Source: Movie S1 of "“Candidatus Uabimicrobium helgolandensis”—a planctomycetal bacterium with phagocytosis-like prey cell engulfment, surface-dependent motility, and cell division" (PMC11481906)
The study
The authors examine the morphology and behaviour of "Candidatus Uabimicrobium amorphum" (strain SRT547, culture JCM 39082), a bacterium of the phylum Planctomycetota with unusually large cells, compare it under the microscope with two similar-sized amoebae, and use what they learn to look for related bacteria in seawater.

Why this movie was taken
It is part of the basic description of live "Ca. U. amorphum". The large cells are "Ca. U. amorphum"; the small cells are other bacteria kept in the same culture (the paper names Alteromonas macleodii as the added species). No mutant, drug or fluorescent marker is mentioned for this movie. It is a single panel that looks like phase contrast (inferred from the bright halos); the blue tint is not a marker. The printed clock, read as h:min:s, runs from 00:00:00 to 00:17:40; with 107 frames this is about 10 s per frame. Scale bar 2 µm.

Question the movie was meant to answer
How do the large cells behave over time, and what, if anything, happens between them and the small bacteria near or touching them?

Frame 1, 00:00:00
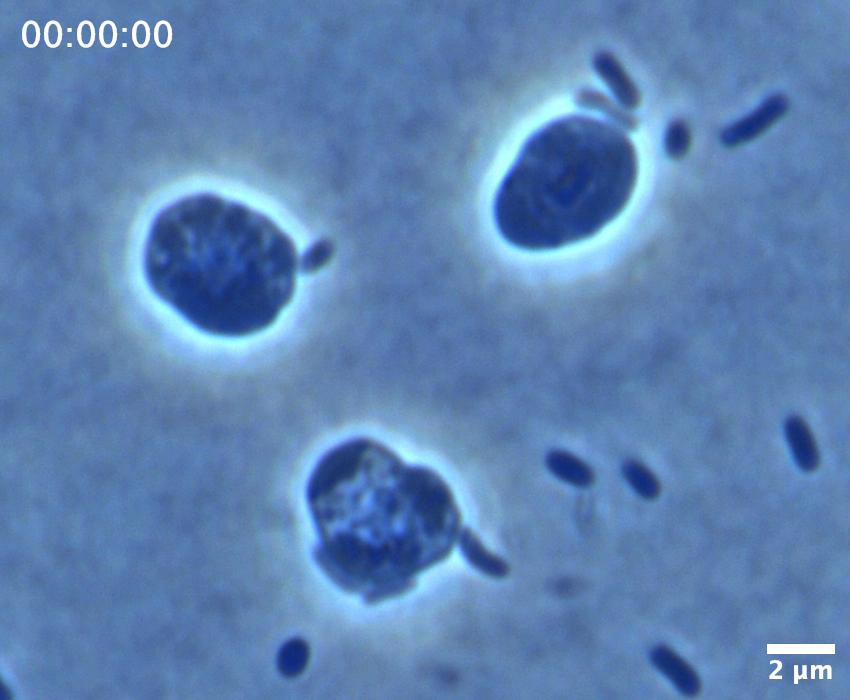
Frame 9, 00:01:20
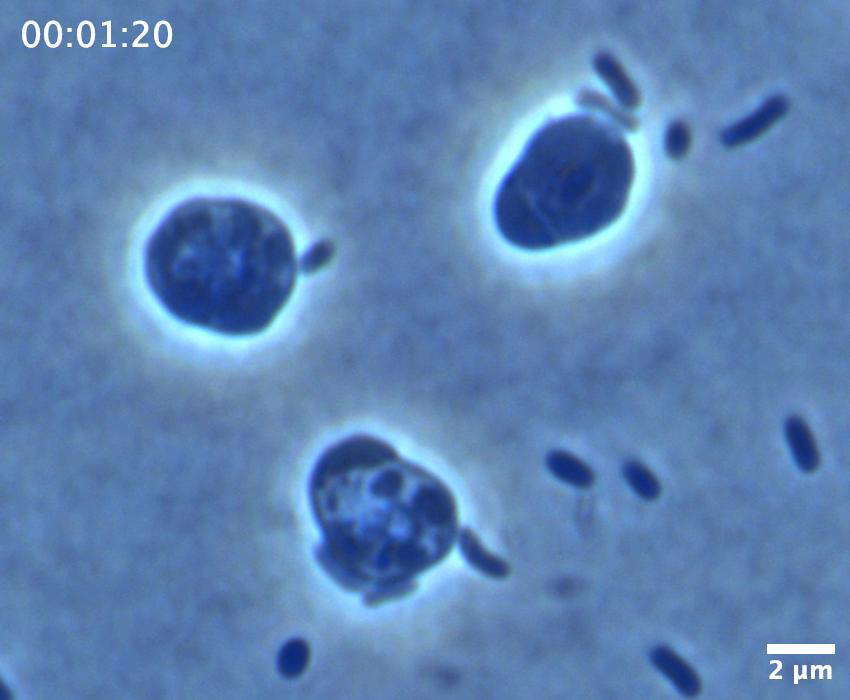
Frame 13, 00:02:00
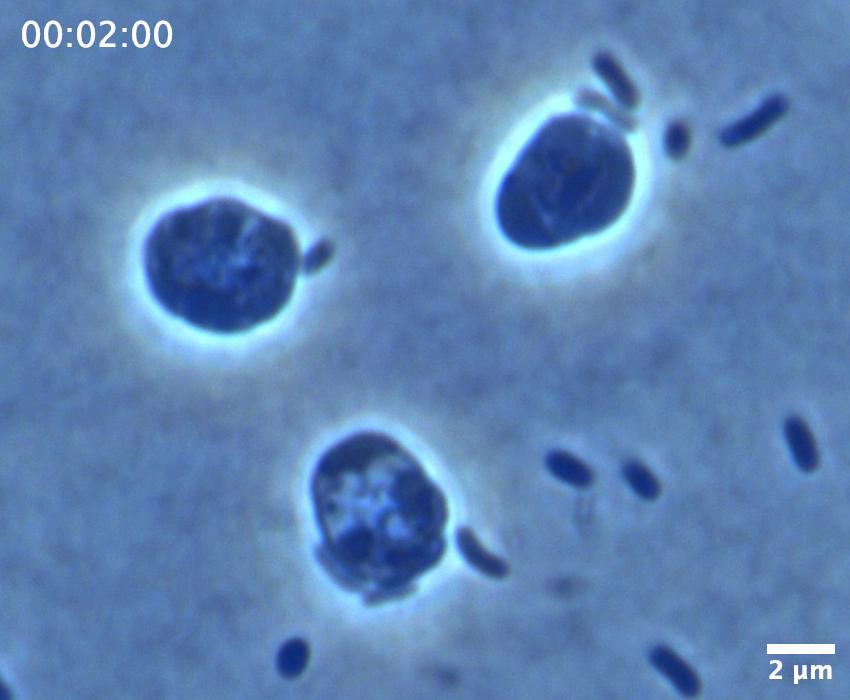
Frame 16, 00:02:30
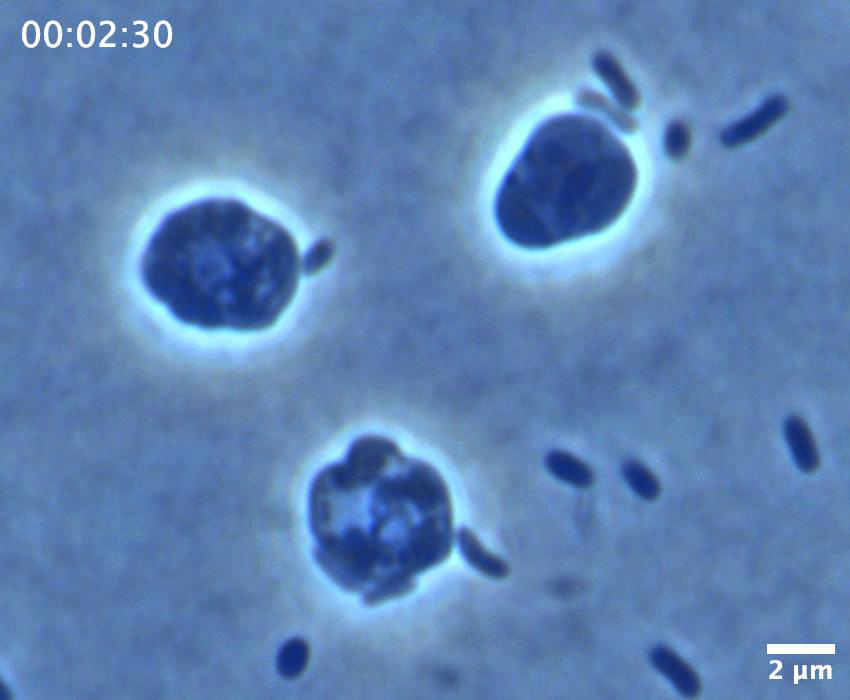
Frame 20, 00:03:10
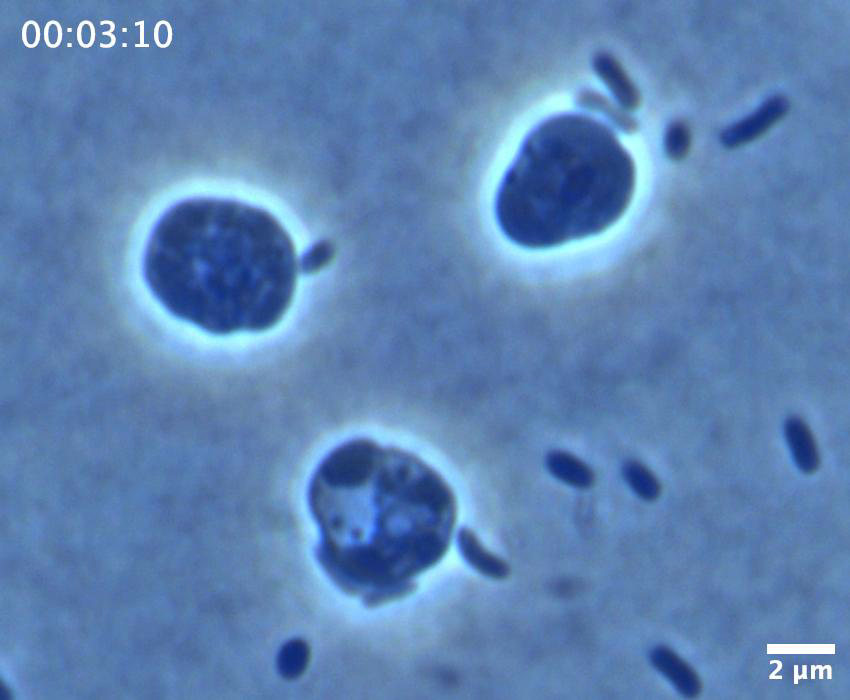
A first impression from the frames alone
Prey waits about 11 minutes at the surface, then is drawn in pole first within two minutes. Frames: the rod hardly moves from 0:00 to about 11:20. From 11:20-11:30 its outer pole moves toward the predator, by 12:00 it swings into line with the entry point, its exposed part shortens, and it is gone by 13:10 while the predator margin barely advances. A rod-shaped dense body then lies behind the closed entry. Established: this organism is known to engulf bacteria. Inference: the slow step is starting uptake (adhesion maturing, or the local envelope becoming competent), and the prey is pulled by an attached pole rather than overgrown. A switch from passive contact to traction would be a testable two-step mechanism in a bacterium. There is only one such event here.

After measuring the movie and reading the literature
Predatory bacterium abruptly pulls in a neighbouring bacterium
In one captured event, a small bacterium lay still beside a large predatory bacterium for 11 minutes, saw the predator's edge draw back and return without being moved, and about a minute and a half later was carried inside end-first in two minutes.

The large planctomycete 'Ca. Uabimicrobium amorphum' eats other bacteria. The first reader saw a rod wait about 11 minutes at a predator's edge and then be drawn in by one pole. What cannot be tested comes first: with one focal plane, no labels and three uptakes, neither polar attachment, nor traction, nor the cause of the delay can be established.

The capture itself is real. The rod's outer tip holds within 14 nm (SD) for eleven minutes. Seven of seven other rods or small cells never move more than 40 nm, while this one moves about a micrometre. Its tip creeps 0.26 µm as it swings round, then travels 1.0 µm in 50 s, and nothing protrudes by 13:00-13:10. So the prey moved; it was not merely covered. A line and a dark band move inward from the same spot. Wide strips separate this from the rest of the cell (0 of 45 null blocks), but narrow rays do not (13 of 72 equal or exceed it), and I chose the clearest row after the fact. A deepening pocket is the best reading, not a demonstrated one.

The waiting story needs changing. At 8:20-9:30 the predator's edge drew back about 0.3 µm and the gap widened at seven of seven threshold settings. The rod stayed put. Uninterrupted adhesion maturing for 11 minutes is therefore not supported, though an invisible slack tether is possible. Movement began 80-100 s after the edge returned. Yet such withdrawals occur elsewhere on the cell, and a similar flank advance at frames 53-57 led to no uptake, so neither marks a trigger.

Nor is it the only event. The lower cell takes one rod at about 3:30-4:00 and another at about 15:00-16:20; the legend lists the same three. Two of three stay at least 11 minutes, one about 3.5, all left-censored. End-first entry is seen in one of three; the bottom rod is covered side-on by a fluctuating margin.

The paper reports the uptake without timing, withdrawal or prey movement; Fig. 1a shows another event, and Fig. S2's image could not be opened. Azide-sensitive uptake by surface invagination was already known in this organism, and tip-first advantage in eukaryotes. What is left is one well-measured example of abrupt end-first uptake following an inconsequential withdrawal. Timed contacts in an open dish, with a membrane dye and z-stacks, would decide the mechanism.

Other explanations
1. Adhesion matures slowly over 11 min, then pulls. For: long proximity. Against: the edge withdrew without dragging the rod. An unresolved slack tether, or adhesion formed only in the last 80-100 s, is not excluded. 0.25.

2. Envelope spreads over a stationary prey. Against for this rod: its far tip moves about 1.3 µm. For: flanks advance 0.4-0.5 µm alongside, and the bottom rod fits it better. As sole cause here 0.05.

3. The rod tilts or slides beneath the flattened cell. For: single focal plane; agarose mounting is one of two preparations in the supplement. Against: notch at the margin and in-plane inward band. 0.2.

4. Ordinary ruffling meets a rod by chance. For: withdrawals of this size occur elsewhere on this cell (12 sector-episodes in sectors at least 40° away, overlapping so not independent), so the 8:20 withdrawal is probably not a response to prey, and the flank advance is not specific. It can explain the start without a special trigger. Compatible with the best reading; 0.4 that it is the trigger.

5. Self-propelled prey. Against: every rod is immobile. 0.03.

6. Drift, focus or splice. Against: checks. Below 0.01.

7. Confinement under agarose sets the delay. The mount used for this movie is not stated. 0.4 that it matters.

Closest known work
Nearest: PMC6906331 (opened; its movies not seen). Same organism; prey taken up by surface invagination, azide-sensitive, with EM of invaginations and ducts. Left as new: in one event, the timing, prey displacement of about 1.3 µm at up to 30 nm/s, and a withdrawal that did not move the prey; none is in the passages read.

PMC11481906 (source, opened): same movie, event listed only.
PMC2991294 (opened): eukaryotic model and cited experiments; elongated particles taken up better tip-first; cups complete or stall. Same geometry; different machinery.
PMC7416115 (opened): Dictyostelium cups and elongated targets; the passages read give no delay measure.
PMC11032199 (opened): kinases; no uptake kinetics in the passages read.
PMC11025115 (abstract only): rod wrapping by vesicles.

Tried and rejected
Against my reading:
- Single-ray test of the inward line: 13 of 72 null blocks equal or exceed it.
- The wider radial strip passes (0 of 45 blocks), but outward motion reaches the same score once.
- The flank advance is not specific: same size at frames 53-57 without uptake.
- Withdrawals of this size are part of general ruffling.
- The bottom rod of the lower cell does not enter end-first.

Dropped or unusable:
- Imprint at the former rod site: too faint.
- Rod centroid shift of about 2 px during the gap: judged optical because the far tip is fixed.
- Lower-right rod as a non-taken contact: intensity between it and the cell stays at 153-175, never as close as the target.
- First control tracking gave NaN for several rods; redone.
- Single-line facing-margin trace is noisy; polar margin used as well, itself unreliable on rays through the rod from frame 73.
- Movie S2 and S4 cannot test contact timing in this species. S3 opened, not analysed.
- Fig. S2 image unopenable.

